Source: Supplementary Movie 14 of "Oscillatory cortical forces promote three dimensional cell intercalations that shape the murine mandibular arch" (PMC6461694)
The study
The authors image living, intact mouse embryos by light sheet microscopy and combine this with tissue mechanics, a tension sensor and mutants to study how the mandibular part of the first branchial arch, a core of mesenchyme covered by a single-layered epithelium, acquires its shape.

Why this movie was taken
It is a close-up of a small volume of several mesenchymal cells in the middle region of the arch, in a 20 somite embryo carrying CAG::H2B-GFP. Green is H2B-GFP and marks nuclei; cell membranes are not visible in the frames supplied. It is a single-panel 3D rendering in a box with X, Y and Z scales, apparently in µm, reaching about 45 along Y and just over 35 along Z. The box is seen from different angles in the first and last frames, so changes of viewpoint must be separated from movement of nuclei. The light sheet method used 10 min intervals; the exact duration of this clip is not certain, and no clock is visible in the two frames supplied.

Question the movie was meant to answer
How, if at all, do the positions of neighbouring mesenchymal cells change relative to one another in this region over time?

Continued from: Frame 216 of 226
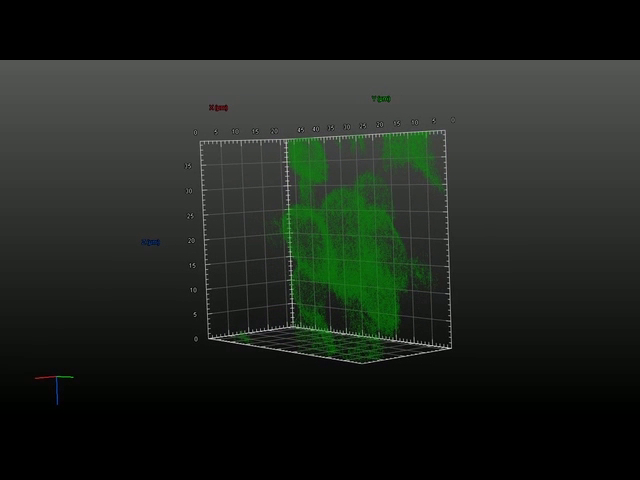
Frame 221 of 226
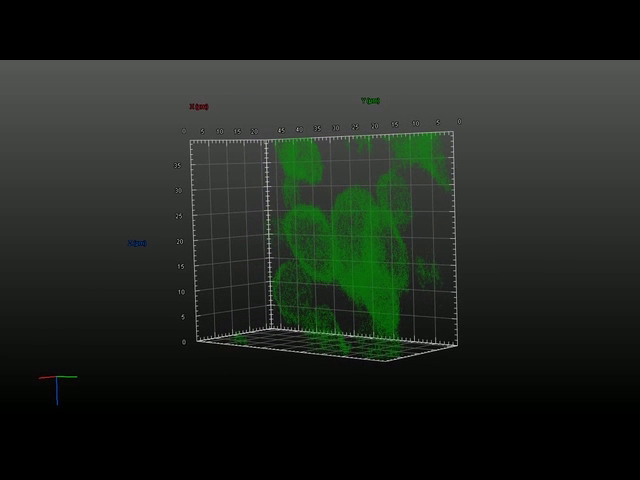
The mesenchymal cells show no new biological change. The view is still turning, probably on the last time point, and nuclei keep their heights. A clear gap opens between the base nuclei and the central mass, so the packing seen there was largely overlap. The high-Y base nucleus emerges as a nearly whole oval at about 4 to 16 µm in Z. It lies at high X, so it is a third nucleus, distinct from the two low-X base peaks that I took as cut by the volume's face. The faint strip below the high-Y, high-Z nucleus shifts relative to it and looks like a slender outline, favouring a separate, weakly captured nucleus over a tapering end.

The large oval, central and elongated nuclei keep their order through the turn, which says nothing about movement. Comparing their depths now with those in the opening turn does: the pair has moved deeper while the other two have not. Whether cells gained or lost contacts still needs membranes. No division is visible.

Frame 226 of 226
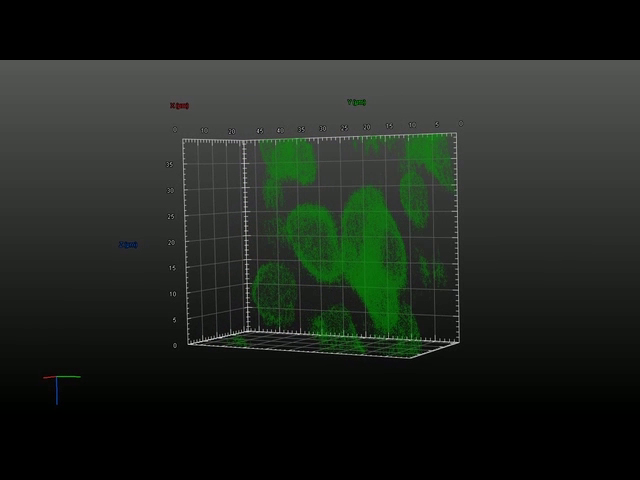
The mesenchymal cells show no new biological change, and the last views separate several nuclei that had only seemed packed together. The nuclei keep their heights while sliding smoothly by depth, so this is still the turning view, probably of the final time point.

The low-Y oval, at about 23 to 33 µm in Z, now stands clear of the central mass, and the whole high-Y base nucleus is clear of the large oval. A faint nucleus at the base also parts from the low-Z tip. The large oval and central nucleus still meet along their lower flanks and lie at nearly the same depth, making them the most plausible neighbours. The elongated nucleus overlaps the central one more, but lies roughly 10 µm deeper, so that overlap is mostly projection.

Overall, the cells drifted together but did not keep a fixed arrangement. The central nucleus sank from well above the low-Z pair almost to its level, and the pair, if I followed it correctly, moved deeper. That is the kind of relative movement intercalation would produce in a deformable tissue, but nuclei alone cannot show which contacts were exchanged, or the tension and adhesion that might drive it. I saw no division.

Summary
The mesenchymal core of the mandibular arch is a deformable tissue whose cells can travel together while changing position relative to one another. H2B-GFP shows nuclei only, so adhesion, protrusions and cortical tension are possible causes that this movie does not show. The opening turn (frames 1–18) is probably one time point. On the movie's clock, nuclei then drifted towards low Y in steps until 1:30:00, by tissue flow or embryo drift. Steps come every 4.5 clock minutes although sampling was stated as 10 min, so speeds are uncertain by about twofold.

Paths were unequal. Between 22:30 and 1:30:00 the central nucleus's top descended from about 37 to 30 µm in Z and the large oval's from about 31 to 27. The low-Z tip stayed level until about 1:03:00, then dropped roughly 1.5 µm at 1:07:30. The space between the central nucleus, slender nucleus and low-Z pair closed in projection by about 31:30. A cleft beside the large oval changed repeatedly and was fully open at 1:21:00. Several brief swellings of all outlines, as at 9:00 and 22:30, are probably brighter acquisitions. The closing turn (frames 179–226) probably shows one final time point. I saw no division.

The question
Neighbouring nuclei do change position relative to one another, in three dimensions. Parallax in the two turns gives approximate depths. The large oval and central nucleus began at X of about 5 and 6 µm and ended near 6 to 7, both about 13 µm further towards low Y and still about 12 µm apart in Y. The low-Z pair began only 2 to 5 µm deeper than the central nucleus and ended roughly 11 to 13 µm deeper, if the elongated nucleus and tip are that pair, as their continuous outlines suggest. Meanwhile the central nucleus came down almost to the pair's level: the difference between their tops fell from about 15 to 4 µm. Nuclei stacked along Z thus ended side by side along X. Uniform drift cannot produce this, and no single rigid rotation readily does, because two cells held their depth while the pair did not.

This favours three-dimensional rearrangement, so my interval-by-interval "same order" reading was too strong. It fits the oriented, largely centripetal intercalations described for the middle region [PMC7327709, citing earlier work on the arch]. A completed exchange of contacts is not shown: membranes are unlabelled, I lost the slender nucleus in the central mass, and the pair's identity is probable rather than certain.

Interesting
1. The local group shortens along Z while spreading in depth. The apparent widening between the large oval and low-Z tip along Y is mostly the tip moving deeper: allowing for depth, their Y separation falls slightly, from about 12 to 9 µm. This could be local convergence with extension along X, or shear between cell streams. Confidence is moderate, since depths are known only at the start and end. Tracking nuclei in 3D, subtracting drift and calculating local strain would test it.

2. The large oval became about a tenth longer and more upright at 1:07:30 as its lower end dropped, then shorter again by 1:30:00 as its top followed. The nucleus may deform reversibly as its cell is squeezed or pulled, or simply turn. Confidence is low, because that volume was also brighter. Segmented volume and axes, with membrane labelling and myosin inhibition, could separate these explanations.

3. The cleft between the large oval and central nucleus deepened at 45:00, shrank by about 2 µm at 54:00, then deepened until it opened fully at 1:21:00. These two nuclei lie at similar depth in both turns, so this gap is less likely than the others to be overlap. Contacts may loosen and tighten repeatedly, but nuclei could move without contact change. I am moderately sure of the changing gap and unsure of its cause. Faster membrane and tension-sensor imaging would test this.

